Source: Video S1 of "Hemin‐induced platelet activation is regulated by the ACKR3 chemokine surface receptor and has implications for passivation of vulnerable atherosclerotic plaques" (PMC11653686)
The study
The authors isolate platelets from the blood of healthy human donors, expose them to hemin (an oxidised breakdown product of haemoglobin), with or without compounds that activate ACKR3, and test platelet behaviour by flow cytometry, aggregometry, spreading and a flow chamber assay.

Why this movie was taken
It most likely illustrates the flow chamber assay, in which washed platelets are perfused over a collagen-coated (100 µg/mL), BSA-blocked coverslip at a low shear rate of 500 per second. In that assay platelets were stained with DiOC6 and stimulated with 6.25 µM hemin, some after an ACKR3 agonist, and filmed for about 10 min. This file is a single greyscale panel that looks like transmitted light, with no fluorescence colour. The caption says only that washed platelets are used; whether hemin or an agonist is present is not stated. No clock is printed and the frame interval is not given. Scale bar 10 µm.

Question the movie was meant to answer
How do washed platelets behave at the surface over time?

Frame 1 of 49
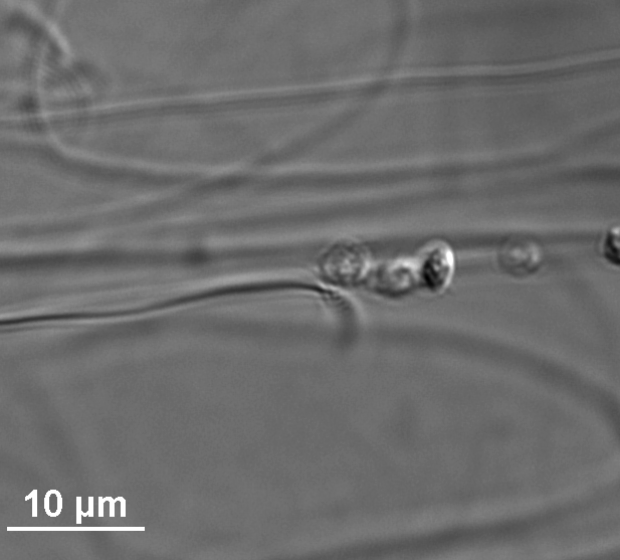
Human platelets are beginning to settle on what is probably fibrillar collagen: long, slender fibres cross the field at several depths, and four or five bodies about 3 µm across, the size of platelets, lie in a row along one of them. Platelets are anucleate fragments that patrol vessels for exposed collagen. From other work, integrin α2β1 helps them hold the fibre, while GPVI signals through Syk and PLCγ2 to raise calcium. That drives granule release, actin-based spreading and activation of αIIbβ3, which links platelets into a thrombus. Washing removes plasma, so von Willebrand factor and fibrinogen must come mainly from the platelets' own granules. Hemin, released when red cells lyse, can also activate platelets and at higher doses injure them; the study asks whether ACKR3 agonists restrain this, although the treatment here is unstated.

Adhesion looks sparse at this point. Three platelets touch near a bend in a sharply focused fibre, one of them compact and strongly refractile, the others paler and rounder with granular interiors. The paler look could mean swelling or loss of contents, or just a different focal height. None shows a broad lamella, and most of the fibre length is bare. One still frame cannot separate firm attachment from passing contact.

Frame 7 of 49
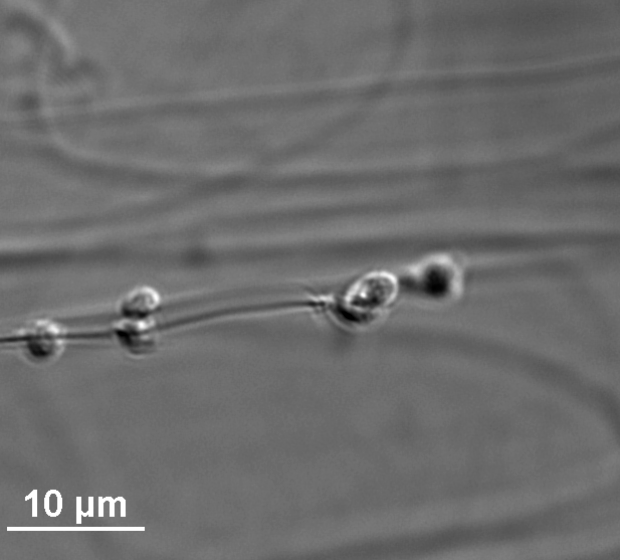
Platelets are now being captured along the sharply focused fibre, but few contacts last. Two platelets land on the bare stretch away from the bend and keep their places through several frames, so these are firm attachments, probably held by α2β1 with GPVI signalling. A third comes to rest against one of them, making a pair, which could be early platelet-platelet cohesion through αIIbβ3 or simple crowding on the same site. Others, including one on the fibre near the bend, appear briefly and are gone by now, probably carried off before their bonds strengthened.

At the bend, platelets change from round to thin to tilted oval outlines, as tethered discs would when turning in flow; this weakens the earlier idea that paleness meant swelling. The cluster has also rearranged, with a dark, narrow link between its remaining bodies, perhaps a membrane tether or fibre. The fibre has shifted and straightened, so it is partly free, pulled by drag or platelet traction. No platelet has visibly spread.

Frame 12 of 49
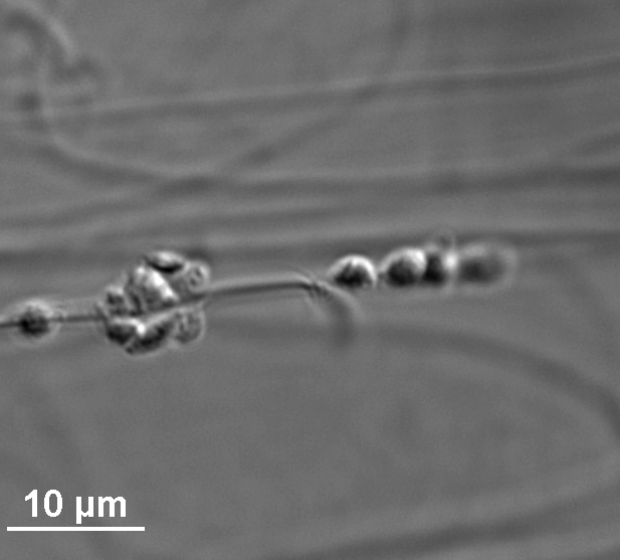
The platelets are now recruiting one another: the pair on the fibre has grown into a small aggregate of about seven or eight, packed on both sides of it. Growth begins abruptly, with several platelets added within one frame, so some may have arrived already clumped; more join by the current frame. The lone platelet nearby on the same fibre gains no neighbours, which favours platelet-platelet cohesion over simple crowding for the earlier pair. Activated αIIbβ3 bridged by granule-derived fibrinogen, with released ADP and thromboxane A2 activating newcomers, would explain this.

One platelet at the aggregate's edge briefly draws out into a thin, pointed process, either a filopodium or a membrane tether pulled by flow. The platelets beyond the bend crowd together, then form a looser chain, with some apparently arriving and leaving, so those bonds still seem weak. Platelet outlines remain distinct, with no clear fusion into a compact thrombus. The aggregate's fibre shifts again, consistent with growing drag or traction.

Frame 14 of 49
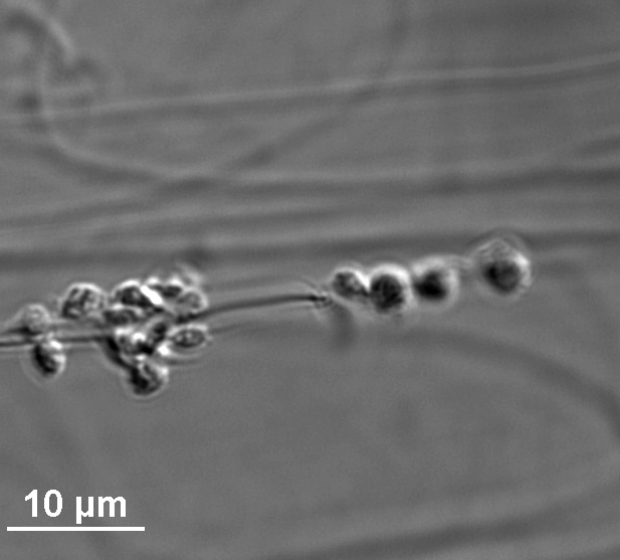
The aggregate is still recruiting platelets, but it is opening out rather than compacting. It stays a tight clump at first, then by the current frame holds roughly ten or more platelets in a looser, lobed arrangement, with one hanging off the side and another added at the edge facing the lone platelet. Newcomers are probably joining through αIIbβ3 faster than actomyosin contraction can pull the mass together, though drag could also be prising it apart.

The lone platelet's site now holds two, on opposite sides of the fibre, so its earlier lack of neighbours was weak evidence against simple crowding. The fibre there now looks like two strands, so platelets may be gripping separate fibrils.

Beyond the bend, a platelet briefly tapers into a thin link toward its neighbour, probably a flow-drawn membrane tether, before four rounded platelets form a chain. Rapid rearrangement makes individuals hard to follow, and suggests these bonds remain labile. None has clearly spread.

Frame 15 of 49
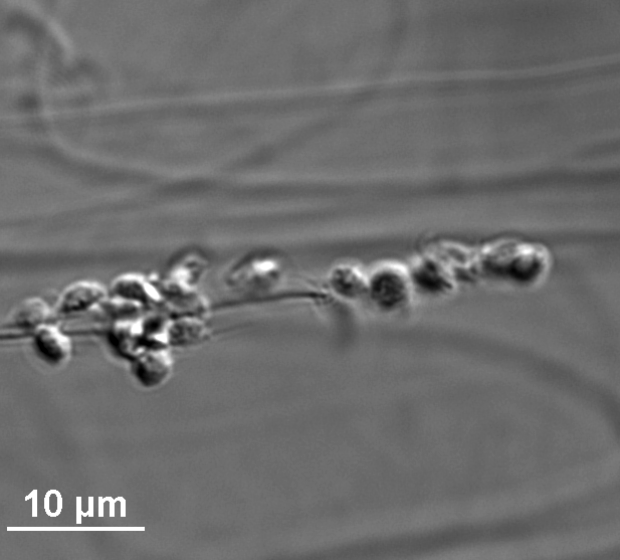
The aggregate now holds together while platelets continue to collect around it. Its main members are recognisable from the previous frame, and the hanging platelet stays attached, so drag is not prising the clump apart over this interval. The lower platelets sit slightly closer to the fibre, but the fibre has shifted too, so contraction cannot be inferred. The platelet on the side nearest the pair changes from rounded to a low dome, through turning or early flattening; one frame cannot decide.

One body now projects from the aggregate's upper edge, and another, elongated and blurred, lies in the gap before the bend. The latter could be a fresh capture or a platelet passing at another height.

Beyond the bend, the two nearest platelets keep their places, so their bonds look steadier than I suggested. Farther along, extra platelet bodies fill the gap in the chain, probably through αIIbβ3-mediated cohesion, although rearrangement of existing platelets may contribute.

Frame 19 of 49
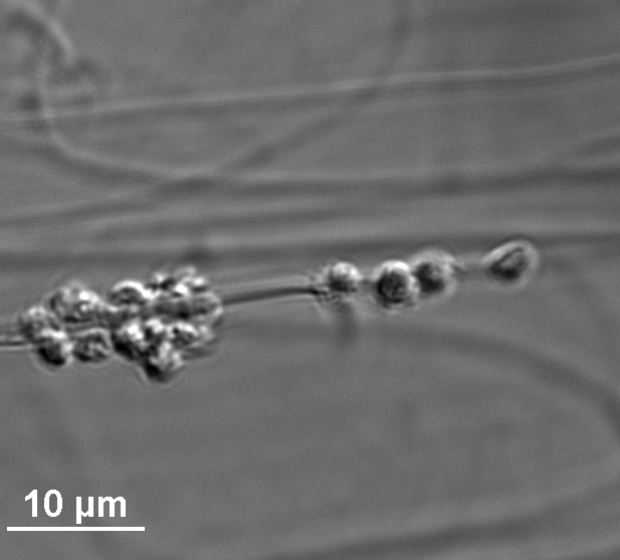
The aggregate has absorbed the neighbouring pair, forming one continuous platelet mass along the fibre. A thin, edge-on newcomer first lands beside the domed platelet, then turns flat against it; another platelet later fills the gap below the fibre. Activated αIIbβ3 probably bridges these platelets, though the collagen itself may also hold the gap-filling one.

Smooth, distinct outlines give way to knobbly, poorly separated ones, most clearly in the current frame and including the flat platelets that had settled on the upper edge. This suggests activation shape change, in which calcium and RhoA signalling drive actomyosin contraction and surface protrusions, together with tighter contacts. Overlapping newcomers could add to the rough look. The mass has not clearly shrunk, so retraction remains unproven.

Beyond the bend, the extra platelets disappear at once, so my cohesion reading there was wrong: those contacts were transient. Four platelets persist, the farthest holding a tapered shape on a thin link, probably a membrane tether under drag or a collagen strand.

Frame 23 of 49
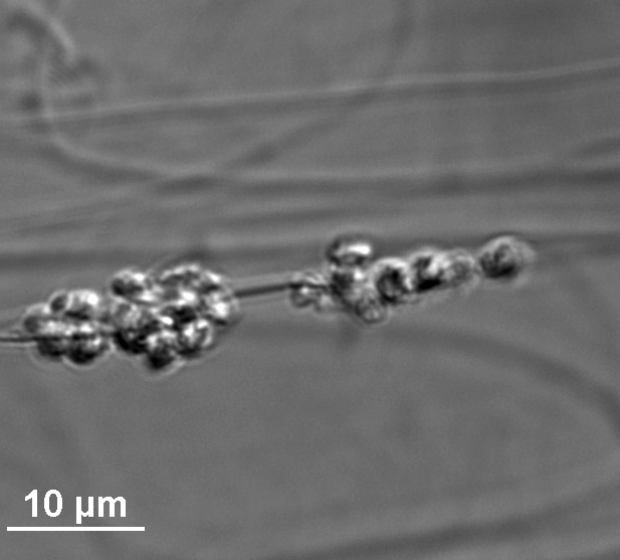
Platelet recruitment now shifts to the bend, where the loose chain is becoming a second aggregate. One platelet settles on the fibre just before the bend, another fills the chain's last gap, and both stay. Then platelets stack above and below the one at the bend, off the fibre axis, so they are probably held by platelet-platelet αIIbβ3 bridges, with locally released ADP and thromboxane A2 priming the newcomers. The farthest platelet loses its taper and looks rounder, so that shape was reversible: a relaxed tether, activation rounding or turning in flow.

The first aggregate gains little by comparison, chiefly rounded platelets at its lower side and bend-facing end. Fine projections on its upper edge, possibly filopodia or edge-on platelets, are no longer distinct. Rounded outlines have reappeared, weakening my activation reading of the knobbly texture. The gap-filling platelet has drawn toward the former pair, leaving a notch, so the mass was less firmly joined than I suggested; local contraction or drag could explain this.

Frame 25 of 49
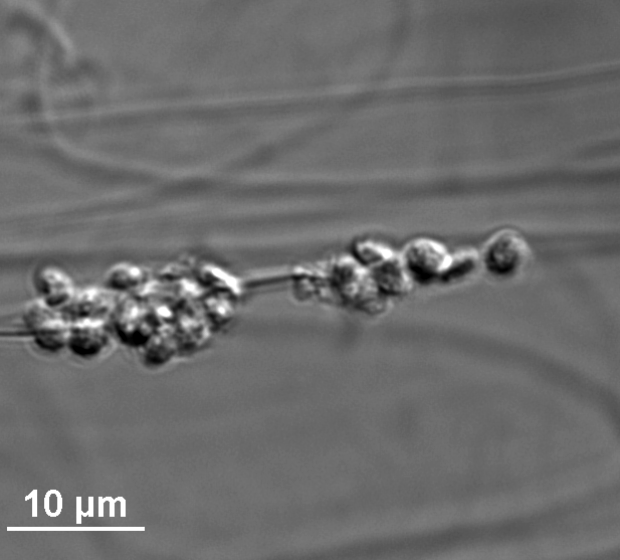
The second aggregate is consolidating by rearrangement rather than recruitment. The platelet stacked above the bend slides along and tilts over both frames, ending in the groove between the bend platelet and its neighbour. It thus trades one contact for two, which probably strengthens αIIbβ3 cohesion; drag, with bonds breaking and reforming, could move it as easily as contraction. The pale platelet that filled the chain's gap turns from a round face to a thin edge and stays in place, so it is still a flat, pivoting disc, neither spread nor firmly anchored. The farthest platelet is rounder still but remains apart.

The first aggregate keeps capturing platelets. A thin, edge-on platelet lies against its bend-facing end in two successive frames, and another has just appeared on top of the former pair, too recently to call stable. The main mass looks more tightly merged along its lower side, but the notch persists and the fibre has also moved, so retraction is still unproven.

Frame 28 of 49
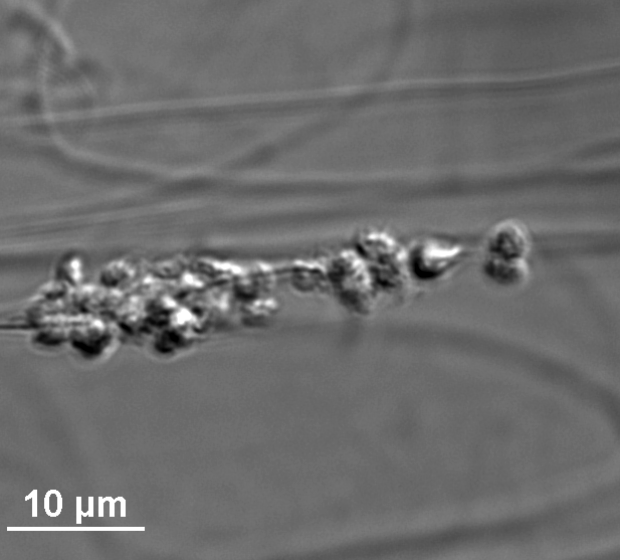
The first aggregate is growing along the fibre toward the bend. Two platelets join its bend-facing end almost at once, one on the fibre and one just below, and both stay, leaving only a short bare stretch before the second aggregate. The lower one arrives smooth-edged and looks knobbly one frame later. This resembles the earlier sequence and is compatible with activation shape change, although turning or defocus could contribute. The platelet on the former pair tilts upright but holds, so its attachment now looks stable.

In the second aggregate, the stacked platelet sits snugly on its neighbour, and fine projections fringe its upper edge, probably filopodia.

Farther along, the flat disc abruptly leaves its gap as a second body appears under the farthest platelet. The disc may have swung across, or washed away as another arrived. Simultaneously, the round platelet takes on a teardrop outline pointing outward and keeps it for two frames. A membrane tether under drag would look like this, and so would a disc tilted over another platelet, so load on the bond is only a guess.

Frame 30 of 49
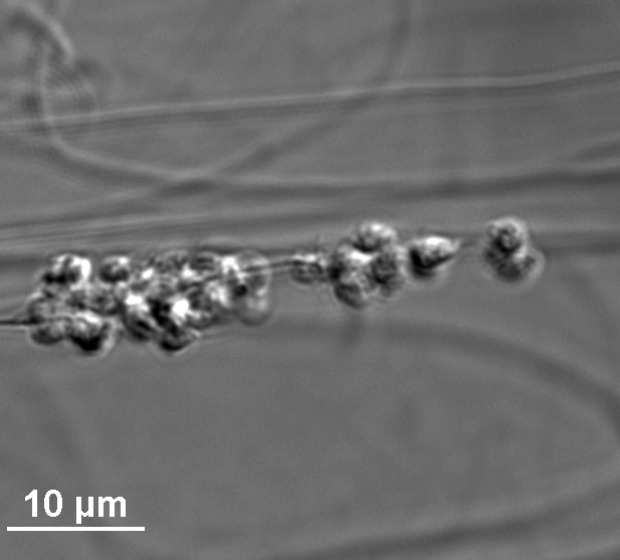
The first aggregate is thickening within itself while its outermost platelets stay mobile. A platelet lodges on the main mass at the notch by frame 29 and stays, narrowing the gap; a second body now sits beside the upright platelet on the former pair, though that platelet may simply have tipped over. αIIbβ3 bridges probably hold these additions.

At the bend-facing end, the two knobbly platelets become pale and smoothly rounded in one frame, the lower one drawing in against the mass. Knobbliness therefore looks reversible here, so my activation reading is weakened again. Turning or a slight focus change could explain it; procoagulant ballooning is possible but needs persistent swelling.

In the second aggregate, four platelets look rounder, and the fringe of fine projections is less distinct. The teardrop briefly resolves into an arched body over a darker one, then reforms, so it may be two overlapping platelets rather than one tethered cell. The body beneath the farthest platelet thins edge-on, then swings outward, like a loosely held disc.

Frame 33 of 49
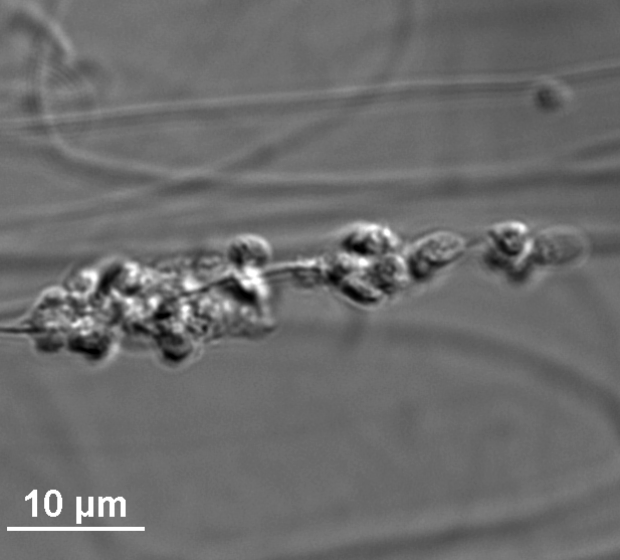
The first aggregate is rearranging at its bend-facing end while it slowly gains bulk. The two pale, rounded platelets there lose their separate outlines by frame 31, and a broad, granular, angular region occupies the space below the fibre through the current frame, crossed by a strongly refractile, slanted body that is probably a disc seen edge-on. Tilted, overlapping discs would explain this; early spreading is possible but not shown. The brief rounding did not persist, so it gives no support for procoagulant ballooning. A rounded platelet emerges above the fibre there and stays, either newly captured or displaced from below. Toward the former pair, a thin, edge-on platelet wedges into the upper groove, but on the lower side the notch still gapes, holding only a slanted, edge-on body and a faint one.

In the second aggregate, the upper platelet broadens, probably because another has joined it, and the lowest one turns edge-on. The teardrop opens into a pale oval over a darker part, favouring two overlapping platelets, with a thin link to the farthest platelet. A pale disc has just appeared beyond that platelet, and a blurred one near another fibre; neither can be called attached yet.

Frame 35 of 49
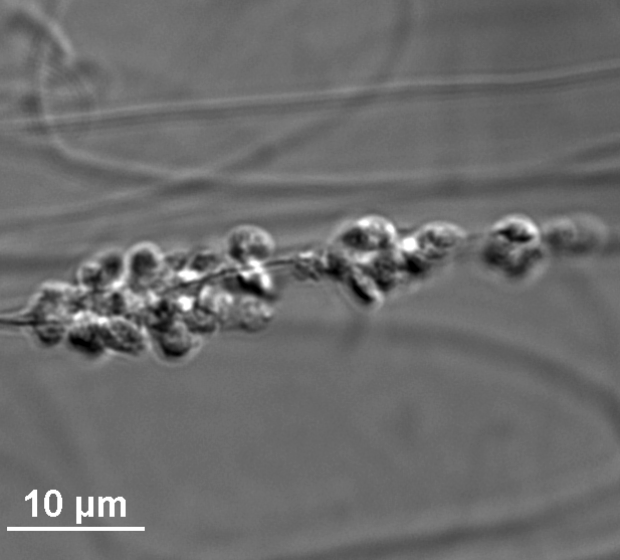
The first aggregate is adding platelets around its edges while its members stay separate. A granular platelet emerges in the upper groove and by the current frame stands as a rounded dome, either a newcomer or the wedged platelet tipping over. Another has just filled the lower-side gap. αIIbβ3 probably holds both. At the bend-facing end, the angular region resolves into a rounded platelet and keeps that form, so my early-spreading reading was probably wrong; these were packed or tilted discs. Outlines sharpen across the mass, partly perhaps from a focus change, arguing against fusion.

Capture remains selective: an edge-on platelet enters the bare stretch between aggregates for one frame, then is gone, probably lost before α2β1 and GPVI bonds matured. The blurred platelet near the other fibre has also gone.

Beyond the bend, the pale disc stays beside the farthest platelet, so it now looks tethered, and the body beneath that platelet broadens, through turning or another arrival. The fibre straightens within the first aggregate, consistent with changing drag or traction.

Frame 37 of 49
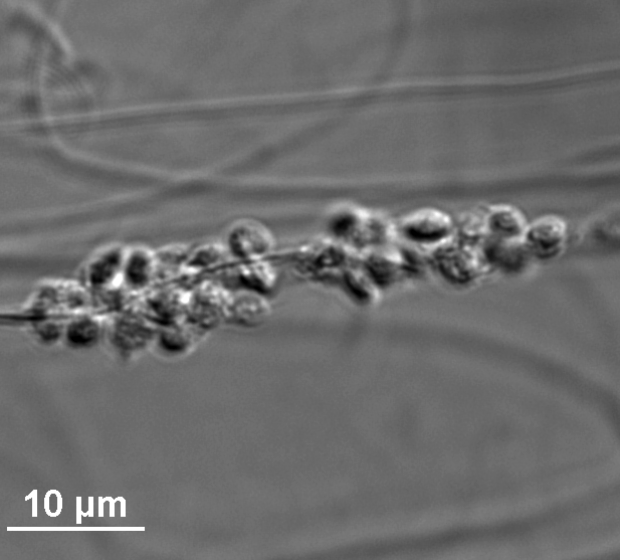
The second aggregate is extending along the fibre and has now taken in the farthest platelets, which had stayed apart. A small refractile body enters the gap by frame 36. By the current frame a coarse, granular platelet lies there with a paler body above it, closing the gap. αIIbβ3 bridges between platelets already held on either side probably help retain newcomers, though collagen may also anchor them; how long the bridge lasts is untested.

Beyond the farthest platelet, a sharply outlined rounded platelet now sits against it, while a faint body lies farther out. The pale disc may have swung inward as another arrived, or been displaced by a new platelet. Above the bend, the broadened body resolves into two parts, supporting the earlier reading that another platelet had joined.

The first aggregate mainly rearranges: two platelets stand side by side at its upper edge, and a lower one turns rough with a short point, possibly a filopodium. The bare stretch between aggregates persists, so capture still favours existing platelets.

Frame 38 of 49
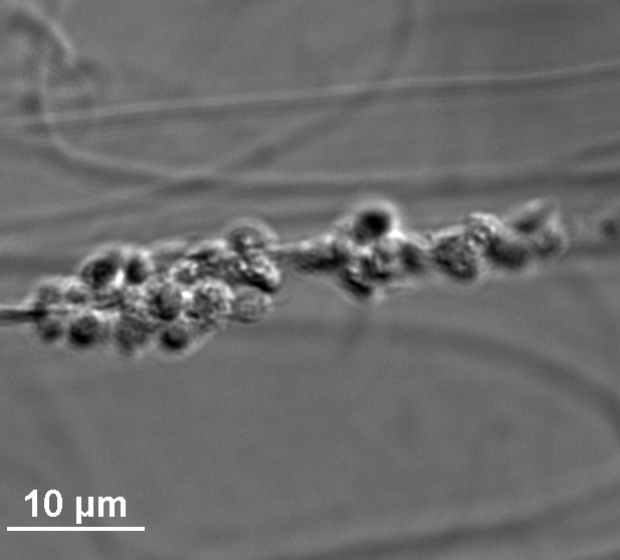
The second aggregate loses or redistributes platelets along its upper edge while its core holds. The smooth, lens-shaped platelet just beyond the bend vanishes from its place, and the two-part body beside it becomes a single dark, rounded one. The lens-shaped platelet may have washed away or rolled onto its neighbour; either way, its bonds were labile, probably too few engaged αIIbβ3 bridges to resist drag. The chain there narrows to a thin link, perhaps a membrane tether or exposed collagen.

The coarse platelet closing the farther gap stays put, so that bridge has survived one more frame, but the weak point has shifted toward the bend. At the outer end, a rounded platelet gives way to a tapered profile pointing outward, which could be a disc tilting or stretching on its attachment.

The first aggregate keeps most of its members. Its bend-facing part looks more closely packed and its fibre has shifted, but overlap and softer focus make contraction uncertain.

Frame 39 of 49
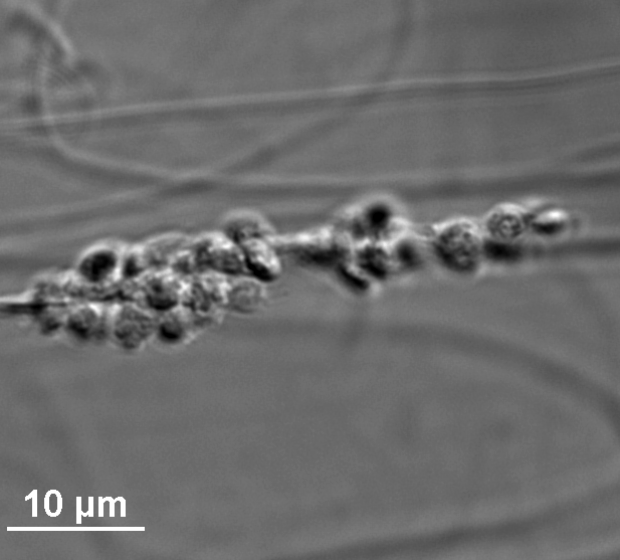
The second aggregate stays linked to its outermost platelets, but that connection is loosening. The coarse platelet in the farther gap holds its place, probably on collagen or several αIIbβ3 bridges. The paler body above it is gone, and a round, granular platelet now sits farther out, over a darker one. The paler body may have rolled outward or been lost. Either way, a narrow cleft now opens beside the coarse platelet, so the bridge is weaker than I suggested. At the tip, the tapered profile becomes a smooth lens. This favours a disc turning on its attachment over a stretched tether.

The first aggregate shifts along with its fibre and keeps most of its neighbours in order, as a coherent mass would under drag or traction. A pale, smooth dome now fills the upper edge between the two side-by-side platelets and the bend-facing end, either a newcomer or a member tipping into view. The mass has not clearly shrunk, so contraction remains unproven.

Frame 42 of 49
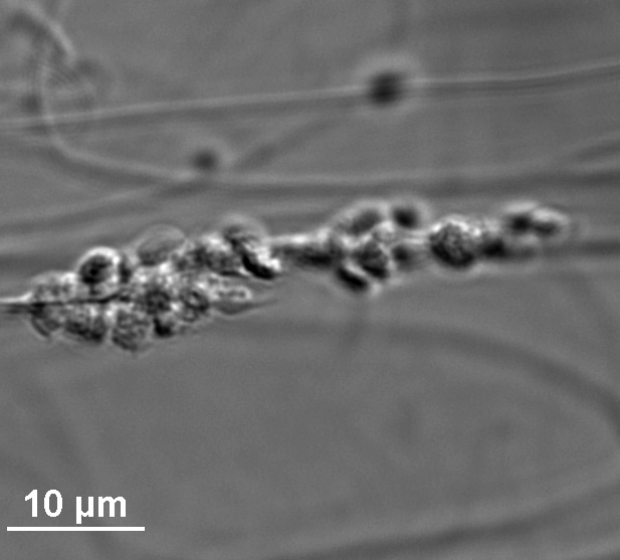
The platelets at the first aggregate's bend-facing end are changing shape. The lower one, pale and round before, shows thin lines at its outer side by frame 40, then narrows into a pointed form trailing toward the bend. Its stepwise change could mean filopodia or a drag-drawn membrane tether. A disc tilting over a fine collagen strand fits as well, because similar faint lines left this end of the aggregate at frames 14-18, before this platelet was captured. Its upper neighbour turns jagged, and platelets along the lower side look rougher and more tightly packed, which would suit calcium-driven actomyosin activity or a change of tilt. The upper dome becomes a larger, smooth, pale oval and stays so; this could be a disc turning face-on or procoagulant ballooning, which needs a phosphatidylserine marker to confirm.

In the second aggregate, the dark upper platelet shifts outward and separates into two bodies, so the lens-shaped platelet I thought possibly lost had more likely rolled onto its neighbour. The coarse bridging platelet still holds.

Another platelet appears by a separate fibre at frame 40 and keeps its place, probably held through α2β1 and GPVI; one beyond it has only just appeared.

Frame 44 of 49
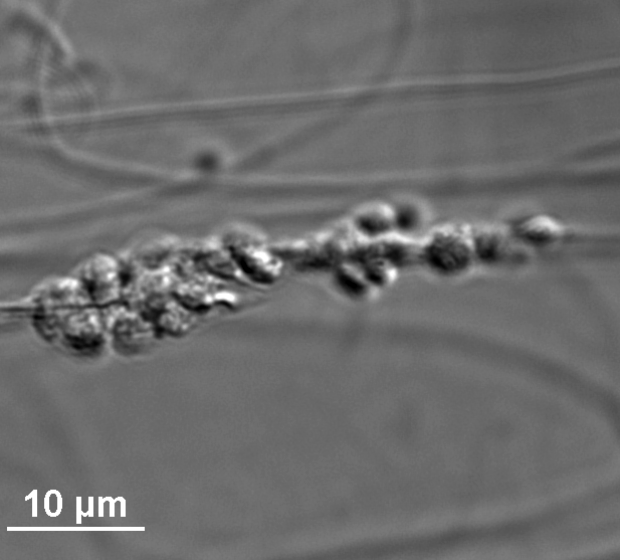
The first aggregate has stopped gaining platelets, while those it holds keep turning and reshaping. Its outline covers about a tenth less area than at frame 39, which could come from discs tilting edge-on, closer packing or loss of a platelet. The pointed platelet at its bend-facing end becomes a thin, refractile body by frame 43, then shortens toward the mass, leaving a faint trailing line. Actomyosin could be pulling it in along a process, but a disc tilting edge-on would look similar, and the line may be a tether or collagen strand. The upper pale oval loses its smooth outline and turns granular, so it was more likely a face-on disc than procoagulant ballooning. At the opposite end, platelets bulge into rounded domes separated by clefts, so they have not fused; clefts alone do not exclude some retraction.

In the second aggregate, a lower platelet swings about 0.5 µm outward from the core but stays attached, and the two profiles at the tip nearly merge into one lens beside the fibre. The coarse bridging platelet still holds, probably through several αIIbβ3 or collagen bonds.

On the separate fibres, the earlier arrival persists, whereas the latest is gone by frame 43, before it could adhere firmly.

